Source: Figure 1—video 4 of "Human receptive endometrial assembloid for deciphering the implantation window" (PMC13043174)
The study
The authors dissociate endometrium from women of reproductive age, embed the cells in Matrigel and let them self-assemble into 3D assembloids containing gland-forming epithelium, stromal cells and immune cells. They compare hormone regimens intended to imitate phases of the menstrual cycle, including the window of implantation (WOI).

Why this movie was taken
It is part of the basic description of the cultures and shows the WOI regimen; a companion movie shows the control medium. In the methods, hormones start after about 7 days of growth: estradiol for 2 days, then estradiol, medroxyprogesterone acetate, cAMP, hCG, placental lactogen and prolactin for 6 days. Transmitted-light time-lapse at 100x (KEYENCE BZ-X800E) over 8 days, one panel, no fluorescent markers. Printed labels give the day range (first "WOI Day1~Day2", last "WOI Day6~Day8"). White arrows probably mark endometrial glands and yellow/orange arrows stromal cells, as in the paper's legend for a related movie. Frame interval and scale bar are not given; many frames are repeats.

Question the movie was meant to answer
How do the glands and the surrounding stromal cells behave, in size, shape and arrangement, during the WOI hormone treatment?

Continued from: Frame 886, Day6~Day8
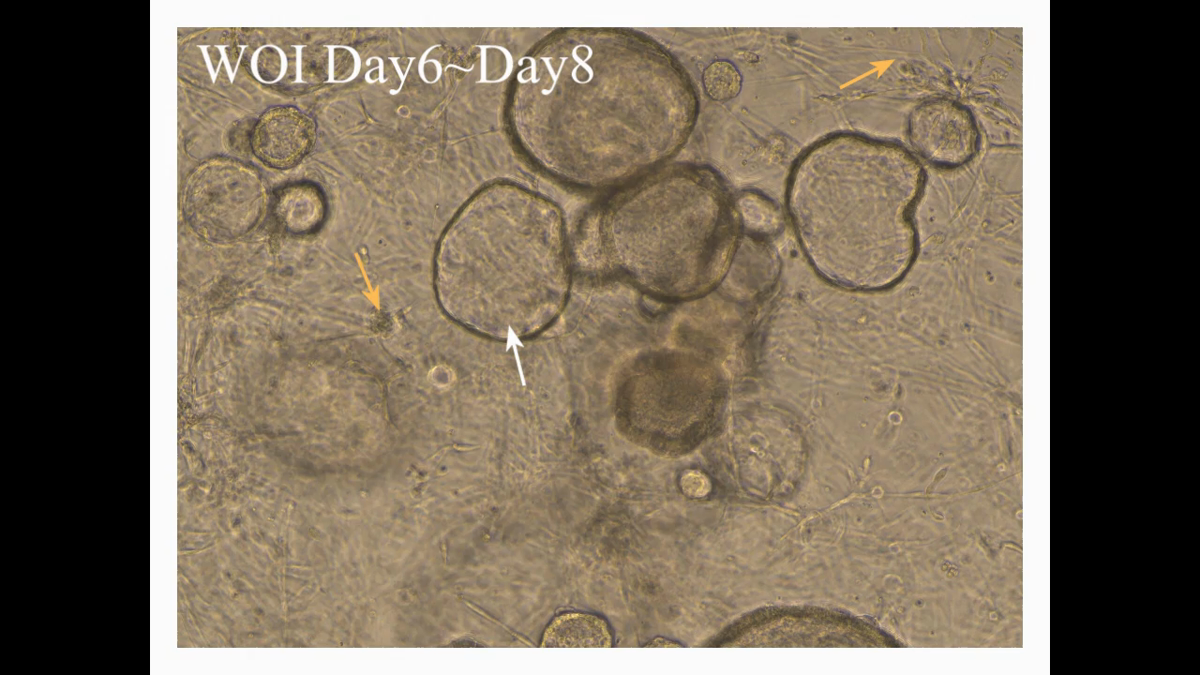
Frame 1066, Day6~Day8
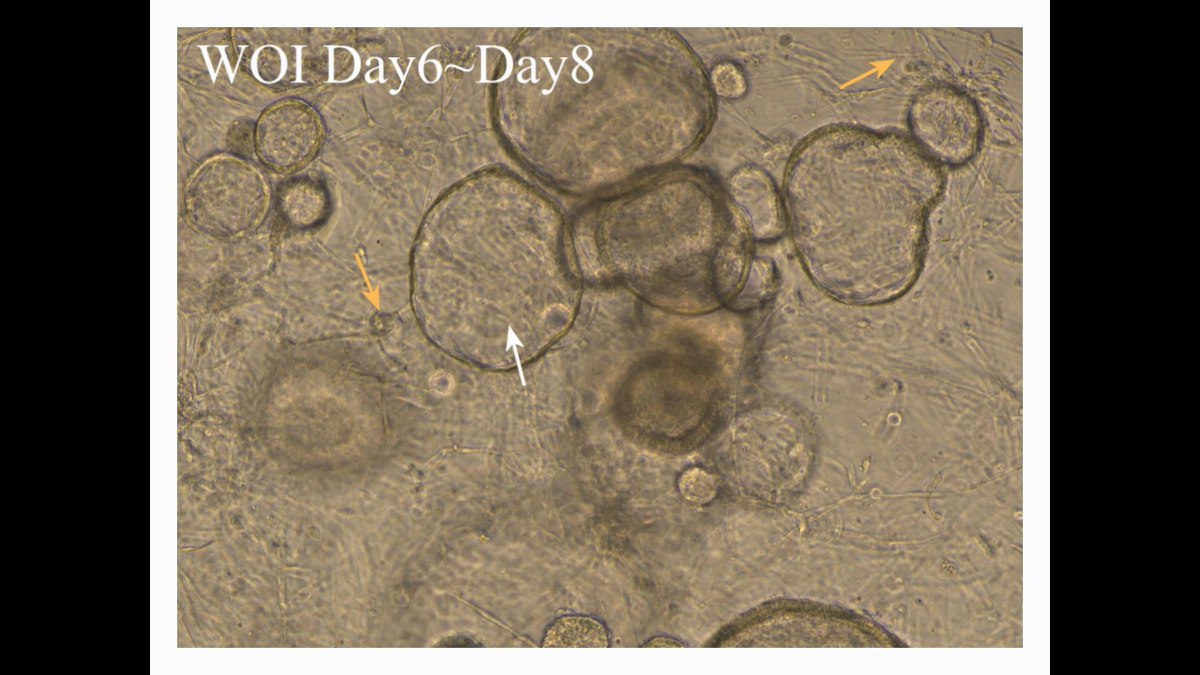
Fluid entry, perhaps with some growth, outpaces leakage and wall resistance from the start of this interval, and then slows. The gland at the white arrow gains about a quarter in width and length; in projected area it adds roughly a third over the first half but only about an eighth over the second, as if rising wall tension, leakage or crowding were beginning to oppose filling. The uppermost and notched glands each widen by about 15%. Their rims stay thin, consistent with an epithelium that stretches as its lumen fills. The notched gland's cleft deepens briefly during the fastest swelling and then opens into a shallow dent, so lumen pressure helps unfold this wall but does not act on it evenly.

Crowding now shapes the tissue. The white-arrow gland presses against the overlapping pair and spreads across a small vesicle at its margin; the vesicle keeps its outline, so overlap in depth is likelier than fusion. On the pair's other side, the upper vesicle enlarges and elongates between neighbours while the lower one becomes smaller. The dense gland barely changes size, so swelling remains selective.

Stromal cells keep their slender mesh and strand without obvious decidual rounding.

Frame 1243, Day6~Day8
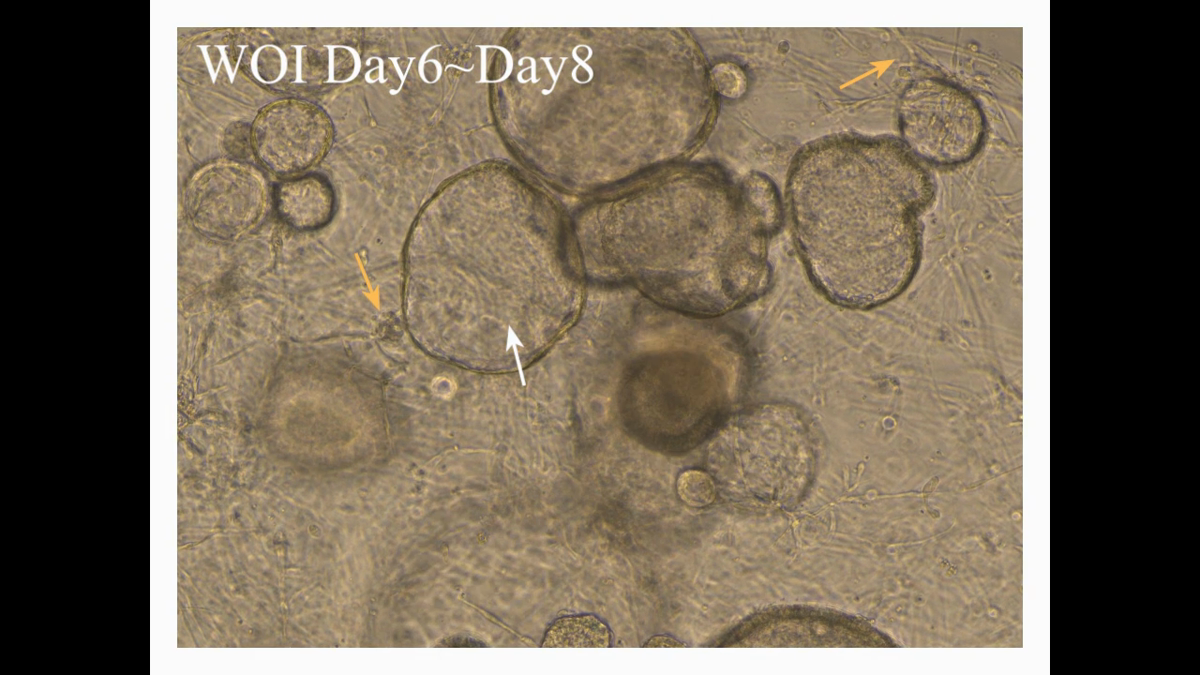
Fluid balance now differs between touching glands: some keep filling while others lose volume and fold. The gland at the white arrow gains about 8% in width, more slowly than before and nearly levelling off; two small round glands widen by about 20% and 12%, while the uppermost holds steady. The notched gland instead narrows by nearly a tenth, its rim thickens, its lumen turns granular and its cleft sharpens. That fits net fluid loss letting the epithelium recoil, with lumen pressure normally holding the cleft open; active contraction of the wall would look much the same.

In the overlapping pair, the crossing outlines gradually fade and the vesicles shrink into a shared scalloped edge. The epithelia may be fusing, or partly emptied walls may be folding together, but focus can hide boundaries and continuity of the lumens is not visible. The dense gland darkens and loses its scalloped inner rim, so my case for a remaining lumen is weaker.

Stromal cells stay slender, without visible decidual rounding.

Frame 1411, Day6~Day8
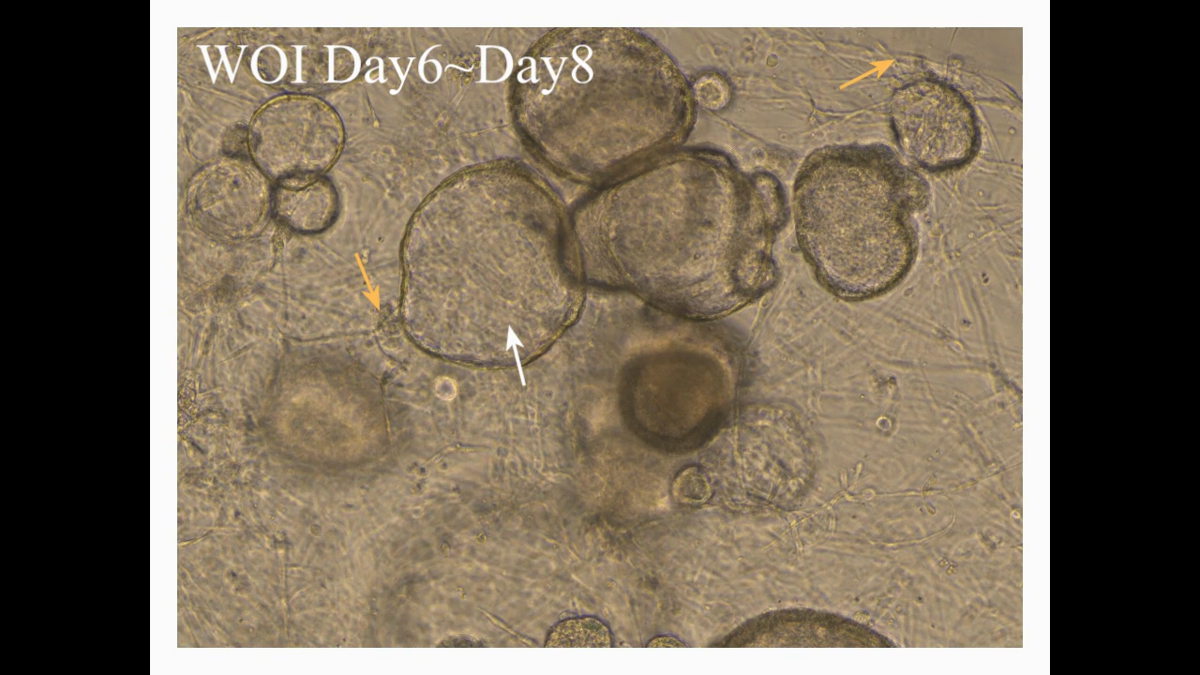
The uppermost gland loses fluid abruptly, whereas the other glands change gradually. After holding its size for nearly the whole interval, it narrows by almost a fifth from one image to the next, probably within about an hour, and its rim thickens; it does not refill in the few images that remain. The small vesicle at its margin moves inward with it and neighbouring glands keep their outlines, so focus alone cannot explain this. A brief leak through cell junctions or a small epithelial rupture is the likeliest cause, with contraction possible. No gap in the wall is visible.

The notched gland contracts slowly, by about 10% in width and length, and then stops. It grows more granular while the wall beside its cleft is pinched into a small lobe, consistent with net fluid loss and folding at the weak point. The white-arrow gland holds steady, and one small round gland widens by about 15% until it overlaps its neighbour, so the hormones do not set one shared volume.

In the overlapping pair, inner outlines and a boundary against the marginal vesicles return, weakening my suggestion of fusion. The dense gland again shows a thick rim around a paler centre, but it stays dark and out of focus, so this is weak evidence for a lumen.

Stromal cells stay slender.

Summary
The endometrial epithelium forms closed glands whose volume depends on growth, fluid entry, leakage and wall tension, within a mesh of slender stromal cells. During Day1~Day2, probably the estradiol phase, most large glands contracted after a brief, uneven expansion. During Day3~Day5, probably after progestin, cAMP and pregnancy hormones were added, many inflated and their walls became thin rims. cAMP-driven chloride and water secretion is a plausible cause, but unmeasured, and glands in the control movie also enlarged. Early in Day6~Day8 swelling continued without a demonstrable pause, then slowed; some glands later lost volume. The white-arrow gland widened about 3.5-fold overall and came to press on its neighbours. The uppermost gland widened by roughly half, then lost almost a fifth of its width between two images near the end. The notched gland more than doubled its early Day3~Day5 width before shrinking, while a fourth gland narrowed by about a fifth and became dense. Three small vesicles at the edge of the overlapping pair were present from the start and inflated at different times. Stromal cells stayed slender; the compact knot below the glands, present from the start, lost definition in the last stage, mainly through focus.

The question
The movie answers this partly. Many glands enlarge, mainly during Day3~Day5 and the first half of Day6~Day8, while some stall, fold, darken or deflate. Expansion crowds them together: the last frame shown has the white-arrow gland against the overlapping pair and reaching the stromal cells at the nearby arrow. Stromal cells keep elongated processes, with no obvious decidual rounding in any stage, and their mesh is rearranged less than the glands. Comparing the Day1~Day2 frame with the later frames shows this best. The control movie limits what can be credited to the hormones: its arrowed gland also widened, by about 1.7-fold, mostly by Day3~Day5, then shrank by about a quarter and turned granular. Enlargement followed by late contraction is therefore not unique to this regimen; the arrowed gland here grew more, but one gland per condition cannot establish a hormone effect. Transmitted light cannot show secretory differentiation, decidual gene expression or immune cells, and focus changes obscure overlapping walls.

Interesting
1. Glands in one medium follow different courses, and one deflates abruptly, probably within about an hour, while its neighbours do not. Epithelial identity, leakiness or secretory capacity may differ, and the sudden loss may be a breach. The divergence is clear; its cause is uncertain. Test with CFTR inhibition, a luminal dextran leak assay and marker staining after tracking.

2. The notched gland creases repeatedly at what appears to be the same stretch of wall. The dent appears as the gland shrinks in Day1~Day2, deepens early in Day3~Day5 even as the gland grows, is later drawn out by further swelling, and sharpens again as the gland loses volume. Lumen pressure alone therefore does not explain it; local stiffness, contractility or attachment could. I am moderately confident that it recurs. Test by imaging actin, myosin and stroma, inhibiting myosin, and ablating nearby stromal cells.

3. The dense gland shrinks and darkens while others inflate. It may have a folded wall, accumulated secretion or dying cells. The change is clear, but focus contributes and its meaning is uncertain. Test with confocal stacks, mucin staining and cleaved caspase-3.

